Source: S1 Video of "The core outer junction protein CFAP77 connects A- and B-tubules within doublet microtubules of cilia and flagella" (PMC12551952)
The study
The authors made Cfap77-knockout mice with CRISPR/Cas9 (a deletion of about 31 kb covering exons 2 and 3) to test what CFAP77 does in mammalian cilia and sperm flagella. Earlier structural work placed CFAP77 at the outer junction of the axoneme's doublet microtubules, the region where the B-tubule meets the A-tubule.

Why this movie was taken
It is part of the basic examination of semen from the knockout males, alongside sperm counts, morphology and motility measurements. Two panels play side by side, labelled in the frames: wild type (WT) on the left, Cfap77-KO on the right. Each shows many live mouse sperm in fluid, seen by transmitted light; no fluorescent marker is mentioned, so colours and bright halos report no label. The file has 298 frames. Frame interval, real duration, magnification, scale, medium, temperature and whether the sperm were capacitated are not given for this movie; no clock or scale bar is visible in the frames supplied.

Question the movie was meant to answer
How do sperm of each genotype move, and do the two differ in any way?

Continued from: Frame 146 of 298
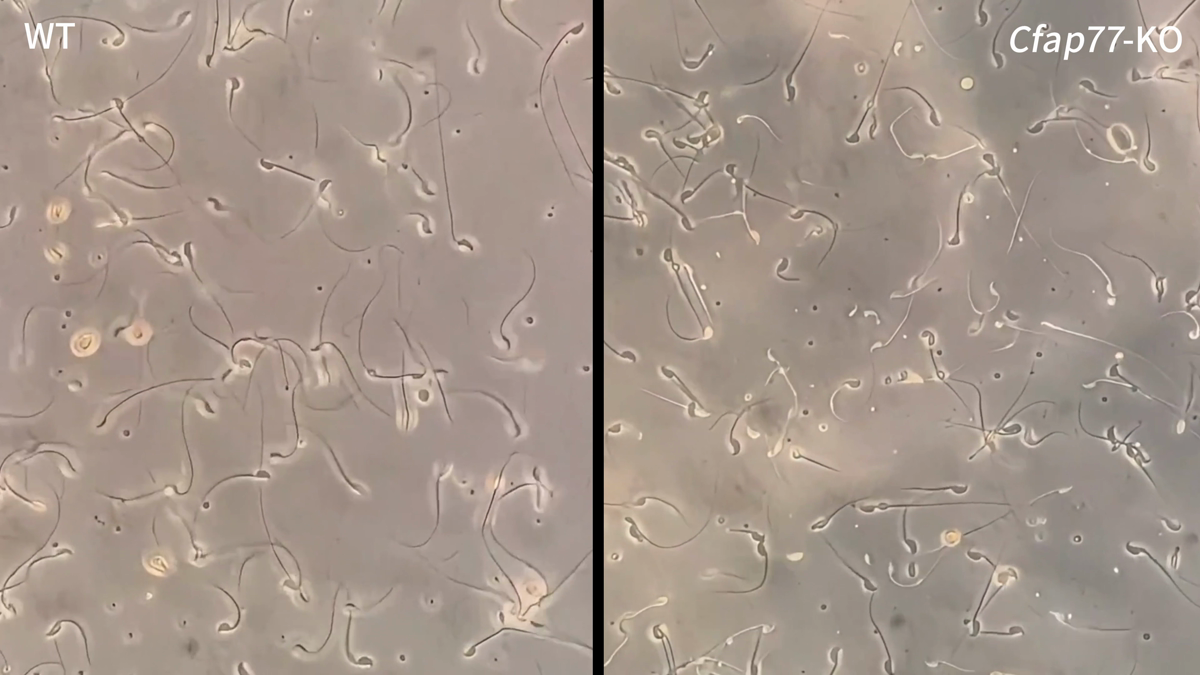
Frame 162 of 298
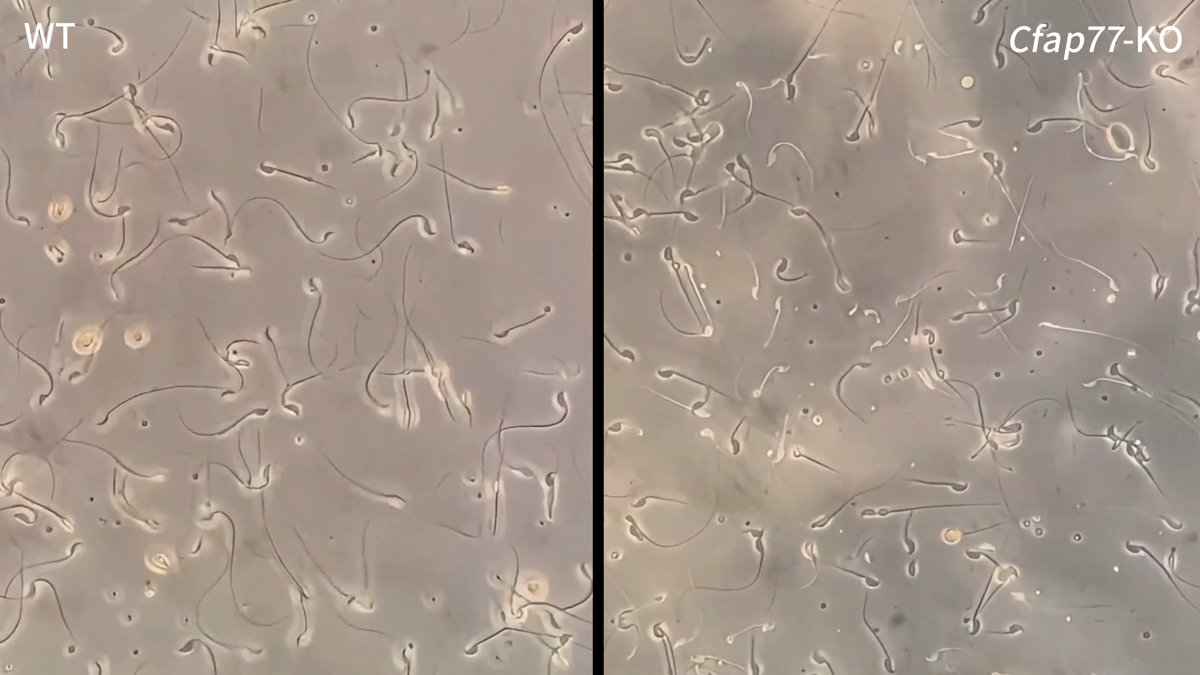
The free wild-type flagella sustain propulsion, replacing almost all the cells in the central area and passing through arcs, S-shapes and near-straight postures. The hooked sperm, by contrast, keeps its front bend toward the same side of its particle, changing little. The sperm resting on its crest is the one that beats: with its head in place, its tail hangs, sweeps out sideways and hangs again. Of these two held cells, one flagellum is therefore cycling and the other is nearly still, so a stiffly bent midpiece is now at least as plausible for the hook as biased dynein activity. The side-by-side pair and the long-arched sperm stay fixed.

In the knockout, a straight tail right of centre has swung round a nearly stationary head. Swinging alone could be passive, so it is weak evidence of a beat. Changed curvature is stronger: upper left, a new arch has formed and a previously arched tail's place is taken by a much straighter one. Some CFAP77-less axonemes thus probably still bend, while the straight pair and lower-right tangle remain inert. The population difference persists, its cause unresolved.

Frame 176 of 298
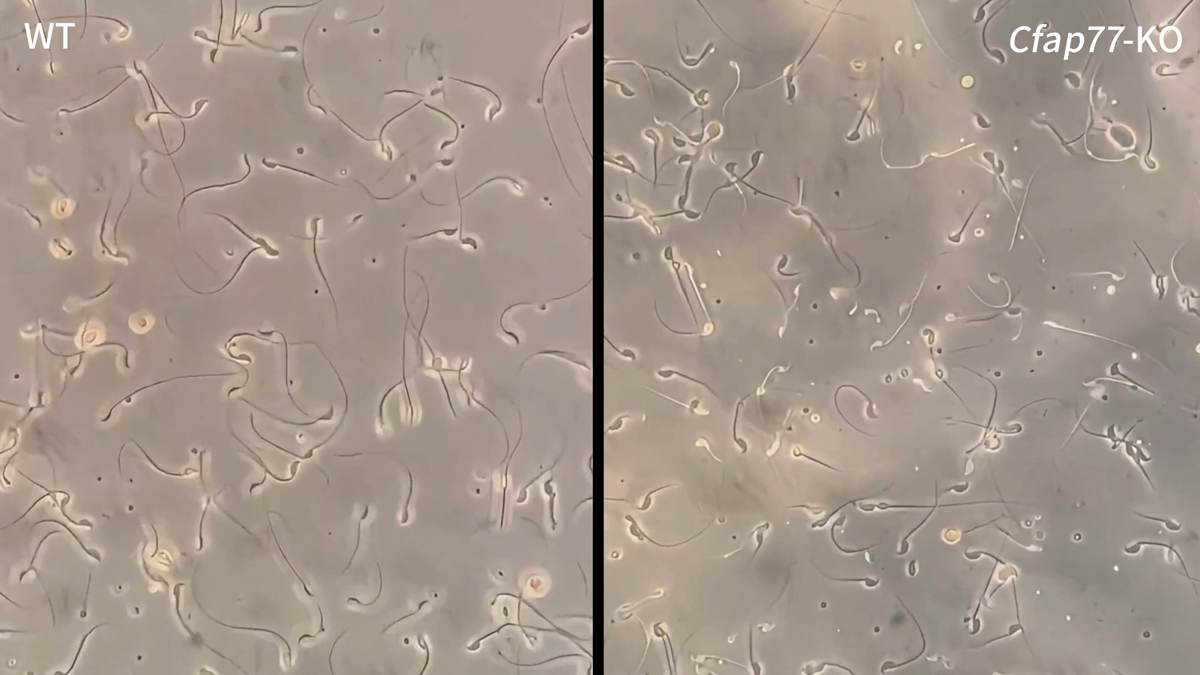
A second held wild-type sperm, just below the hooked one, shows a flagellum cycling against an attachment. Its head stays close to a bright particle while its tail sweeps from an S into a wide loop, changes shape, then returns to almost the same loop. Such recurrence fits a repeating dynein cycle better than passing flow. The loop reaches up beside the hooked sperm but does not belong to it; that cell keeps its front bend around its own particle, and the tail hanging from its crest is a neighbour's. Free wild-type cells around them keep replacing one another.

In the knockout, an arched tail near the centre-left has tightened into a near-ring. At the bottom edge, a tail that leaned to one side of its head now bulges to the other, with the head hardly displaced. Probably dyneins on opposing sides of the axoneme can still act without CFAP77, although passive swinging may contribute. The upper-left straight pair and lower-right tangle remain inert, so the open question is still why so little of this bending becomes travel.

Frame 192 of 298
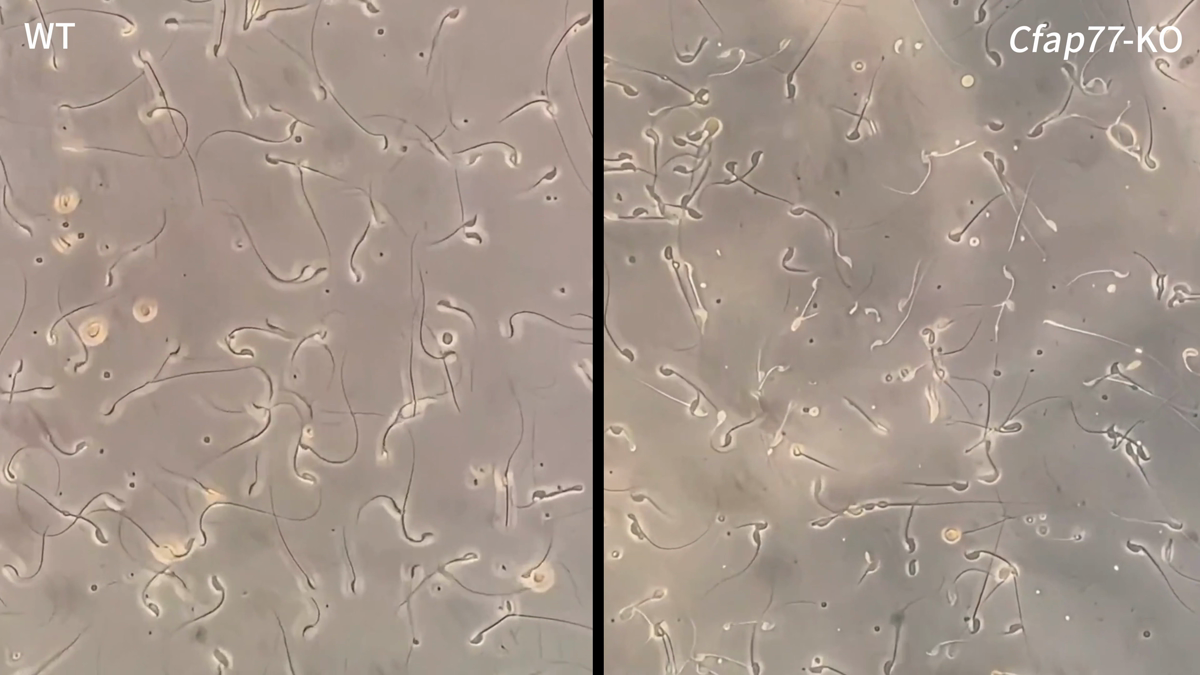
The held wild-type sperm below the hooked one keeps beating in place. Its flagellum closes its wide loop, opens into a shallow curve, then forms a wide loop again while its head moves little beside the bright particle. Its dyneins are probably still cycling against a tether. The hooked sperm keeps its front bend, and neighbours' tails cross its far end, so whether that tail beats is unresolved. Free neighbours keep crossing and leaving.

In the knockout, the near-ring has gone, with a short, nearly straight tail in its place. Above the centre, a tail whose far part pointed to one side now bends to the other, its head barely displaced. The bottom-edge tail that bulged sideways has straightened. Such reversals support active bending without CFAP77, though flow or another cell could contribute. The lower-right tangle and many straight cells remain inert. Because wild-type cells also beat in place when held, what separates the genotypes is the scarcity of free travel, not stationary beating itself.

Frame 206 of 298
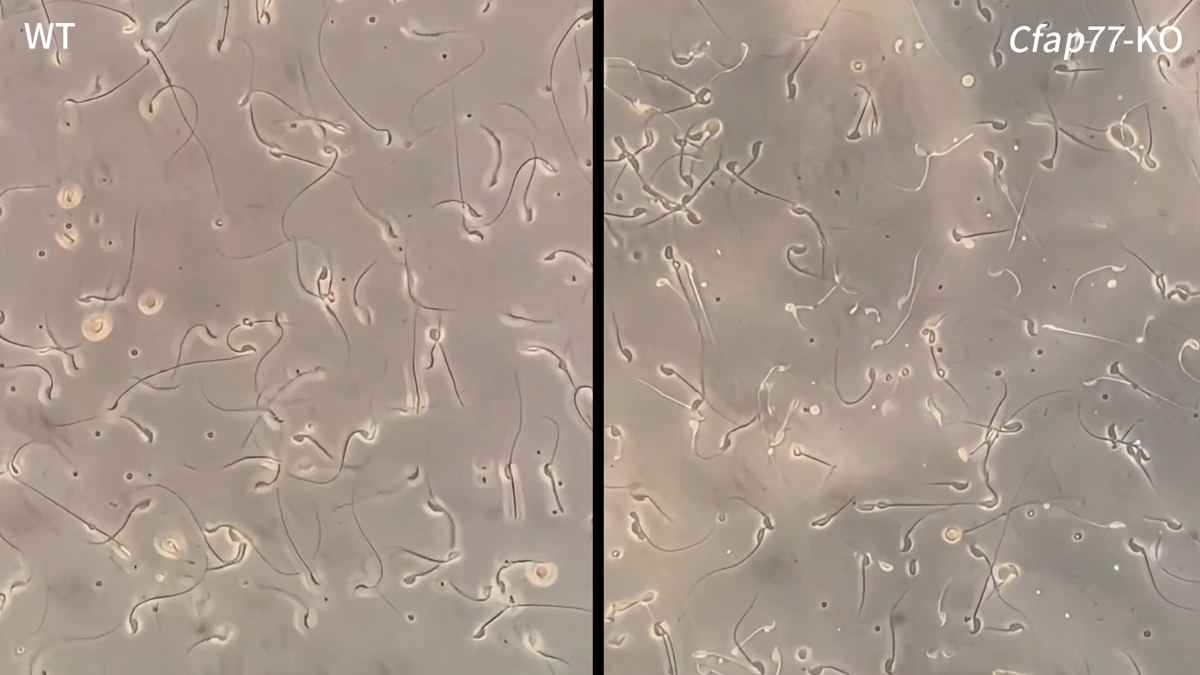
A wild-type sperm beside the fixed, straight sperm at the right shows an attachment that still lets a cell turn. Its short, stiff-looking front part lies sideways at first, tilts over successive frames and then stands nearly upright, while staying within a head length or two of the same place as its free neighbours move on. It is there from the start of the interval, so it is no swimmer newly caught; probably it is bound near one point and turned by its own tail or by passing flow. The hooked sperm again keeps its front bend.

In the knockout, the upper-left cluster has rearranged: tails that lay nearly parallel now cross obliquely, mostly around heads still grouped together. Cells pulling on one another could produce this, so it says little about each flagellum. Better evidence of bending is a deep U-shaped tail newly present near the centre. The wide arc at lower left keeps its old curve and the lower-right tangle is unchanged, so neither shows a beat. Adhesion could account for some knockout stalling, but not readily for the many tails that never change curvature.

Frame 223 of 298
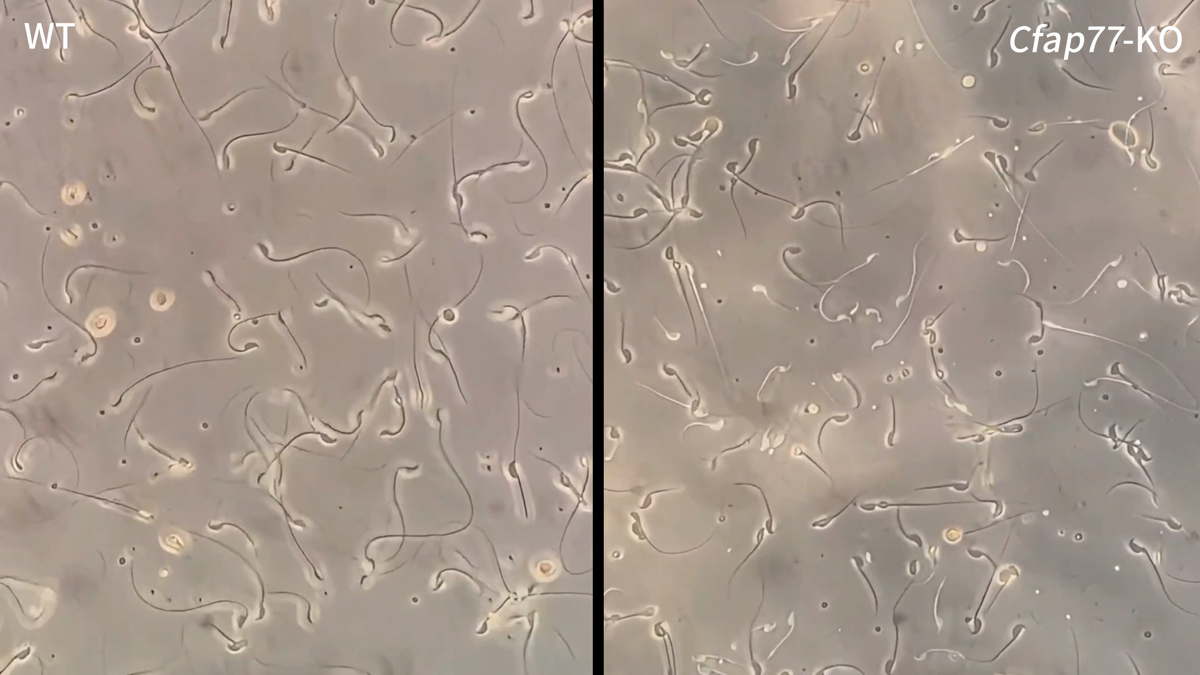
The pivoting wild-type cell keeps swinging on its attachment. Beside the fixed sperm at the right, its upright front part tilts over, then another sperm crosses it, the two making a fork and then an X, while the pivoting cell stays close by. A clearer held beat comes from the tail hanging beside the hooked sperm: its front end hardly moves while the tail goes from curved to nearly straight and back about every seven frames, as repeated dynein cycles would produce. The hooked sperm's own front bend does not change with it. Free neighbours keep crossing, and the side-by-side pair stays fixed.

In the knockout, the deep U near the centre has gone, and a tail just left of it rounds into an arch, then opens. The upper-left cluster has thinned, so some cells have probably left it, by swimming or by being pulled free. The long straight pair and lower-right tangle remain. Knockout cells can therefore bend and sometimes relocate, but turnover is still much lower than in wild type.

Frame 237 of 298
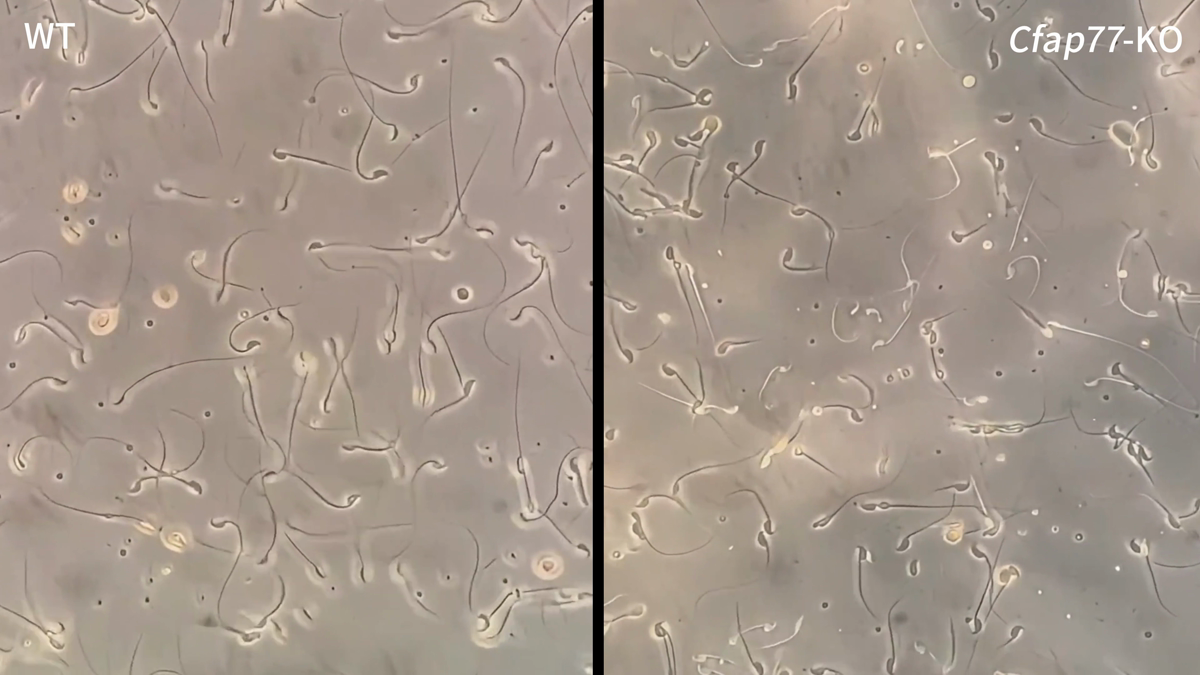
The wild-type swimmers are still driven by renewed bending and turn over around fixed cells. At the right, the fork made by the pivoting cell and the sperm across it comes apart, and the pivoting cell stays nearby, so its attachment is holding. Late in the interval, another swimmer curls in beside the fixed cell's lower end; the fixed cell barely shifts, so its attachment probably resists the push. The side-by-side pair and the hooked sperm's front bend also stay put.

In the knockout, two tails above the centre behave differently. One, straight at first, bends sharply and afterwards keeps roughly that shape, flexing only a little. The other straightens out of an arch and then bends sharply again around the same head position. Some axonemes may thus stall mid-cycle while others keep cycling without travel, although contact could produce a held bend too. Near the right edge, a C-shaped tail now occupies a place where there was none. The straight pair and lower-right tangle persist, and the lower-left arc looks almost unchanged.

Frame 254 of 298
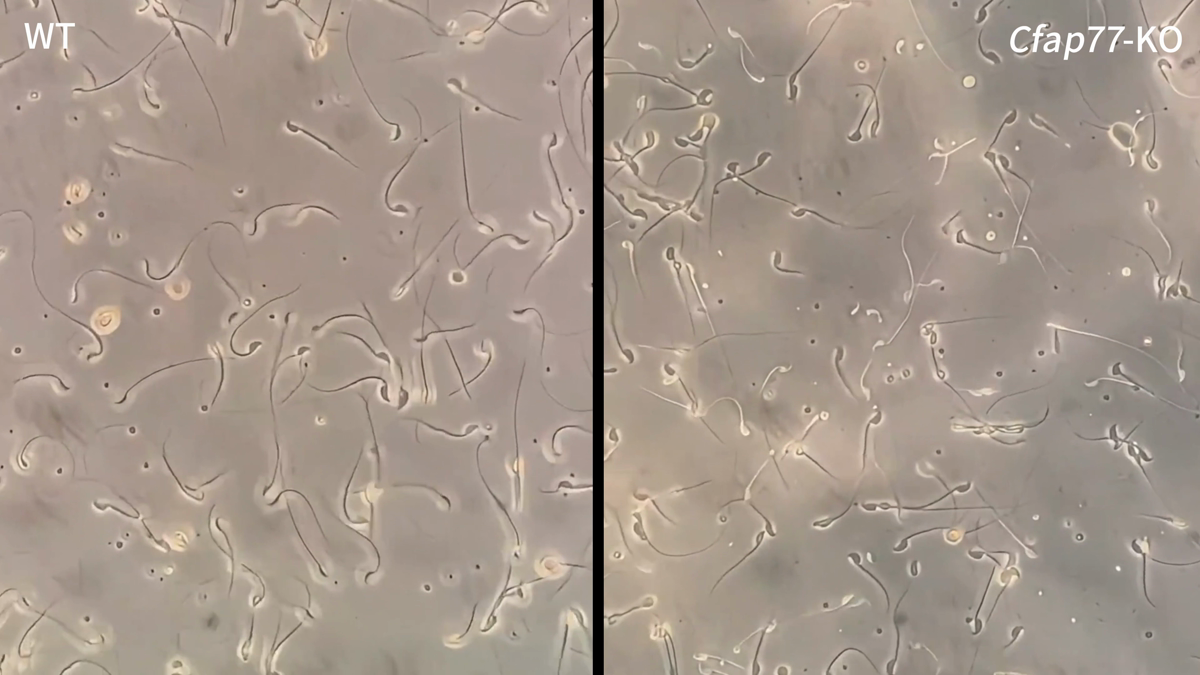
The wild-type flagella sustain propulsion, but a swimmer near the fixed sperm at the right shows that bending and advance need not coincide. For several frames its head, close beside the fixed cell's lower end, hardly moves while its tail holds a deep C; the tail then opens almost straight and the head shifts only slightly onward. Probably contact or a turn checks its travel while dyneins reset the bend. The fixed cell stays upright through this encounter, and the hooked sperm and side-by-side pair also keep their places.

In the knockout, the tail above the centre that had bent for a second time has extended nearly straight around the same head position. Its bending is reversible and repeated, so it is probably a slow beat, although elastic recoil after contact is possible. The other bent tail there keeps its curve and flexes only slightly. At lower centre, a straight tail has curved into a shallow S with its head nearly in place, so some CFAP77-less axonemes probably still bend. The long straight pair, lower-right tangle and lower-left arc persist.

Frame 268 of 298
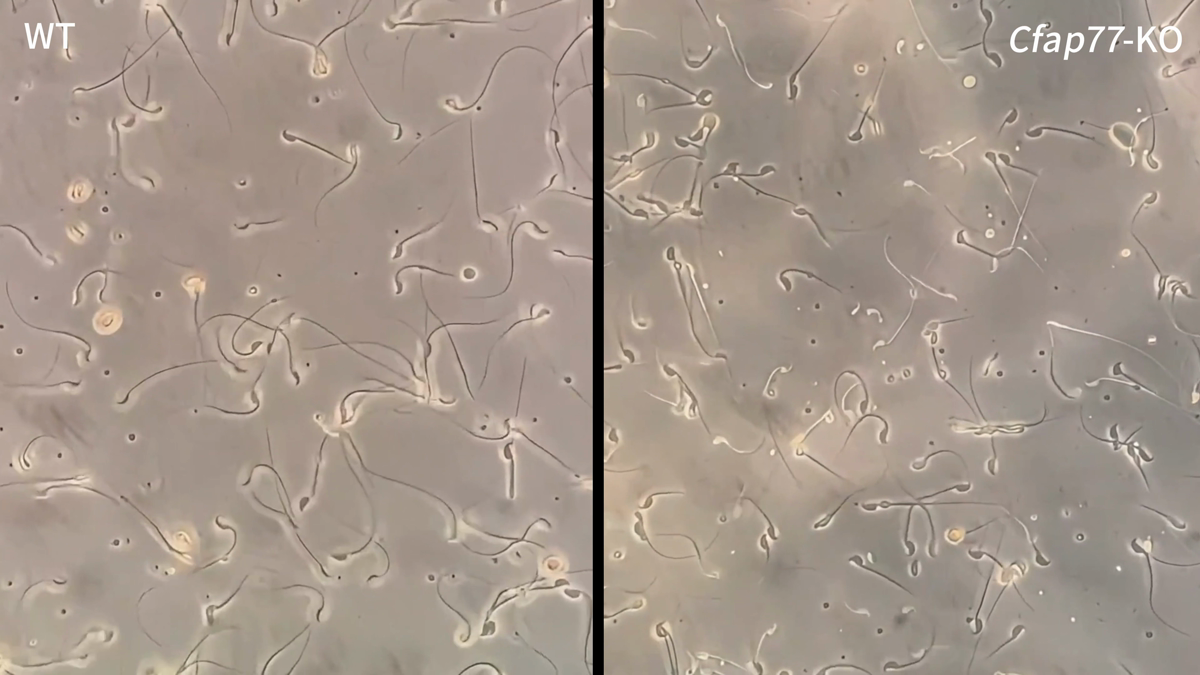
The wild-type flagella push hard enough to move another cell. Late in the interval, a sperm's head comes to lie against one of the round cells I had used as a stationary reference, its tail trailing away from the contact, and the cell shifts. It had already begun to creep before the contact, so it is probably only loosely attached, and nearby beating shakes it. Its round neighbours stay almost still, so bulk flow is unlikely. Free sperm keep turning over, while the hooked sperm, the side-by-side pair and the upright cell at the right hold as swimmers cross them.

In the knockout, the active minority is conspicuous: near the centre, a loop and then two deep arches appear where much straighter tails lay, and a short hooked sperm to their left now shows a long arched tail. At lower left, another sperm moves along the persistent arc and its tail crosses the arc's far end, but the arc itself keeps its curve. Without CFAP77, large bends still form, but most occur within a small area. The long straight pair and lower-right tangle remain, so whether weak wave propagation or tethering limits travel stays unresolved.

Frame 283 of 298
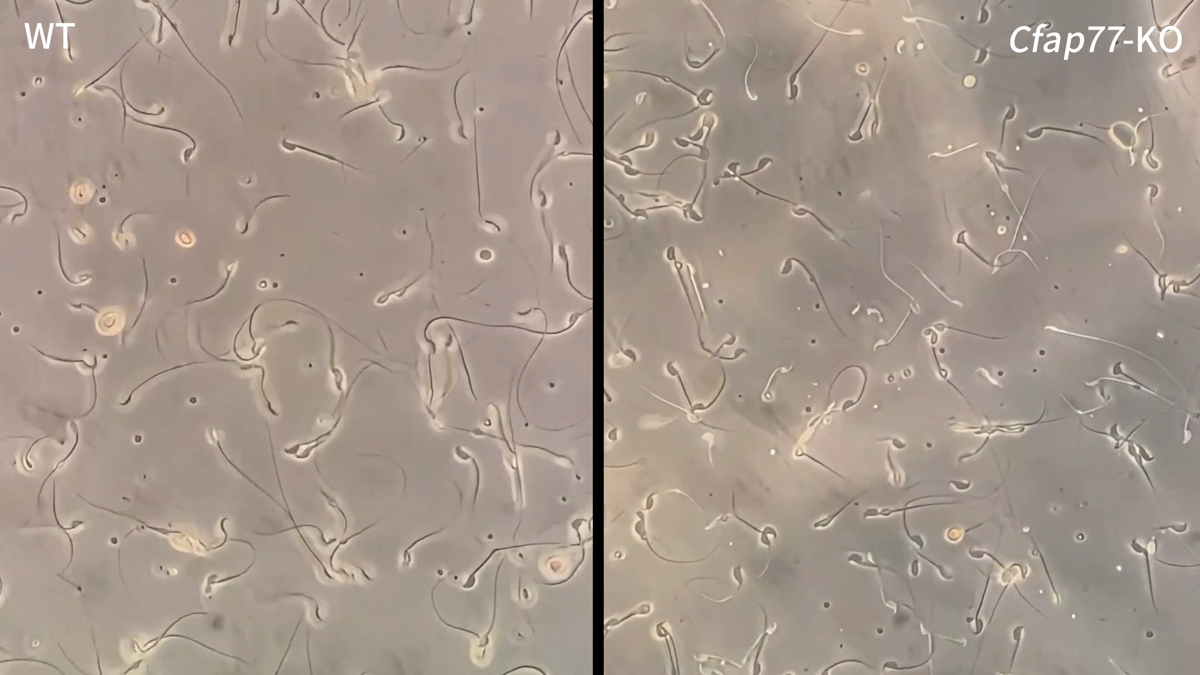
The wild-type swimmer's push now ends, and the round cell it was moving stops. The cell is driven on while the head still touches it, moves about one further width after the head has fallen back, then settles while its round neighbours stay put. Viscous drag allows no coasting, so flow stirred by beating flagella probably carried the loosened cell over the last part. At lower centre, a held wild-type sperm goes from hooked to nearly straight, back to a deep hook and straight again, with about eleven frames between hooks, probably repeated dynein cycles against an attachment. Free cells keep turning over around the hooked sperm and the upright fixed cell.

In the knockout, the sperm lying across the lower-left arc has left, and the arc is fully visible again with its curve unchanged, so it is a held bend rather than a beat. One central arch has gone while the loop beside it persists, and the hooked sperm to the left has swung its tail downward around a nearly fixed head. The long straight pair and lower-right tangle remain. Changes of bend in these other cells show that bending survives without CFAP77, but travel is still scarce.

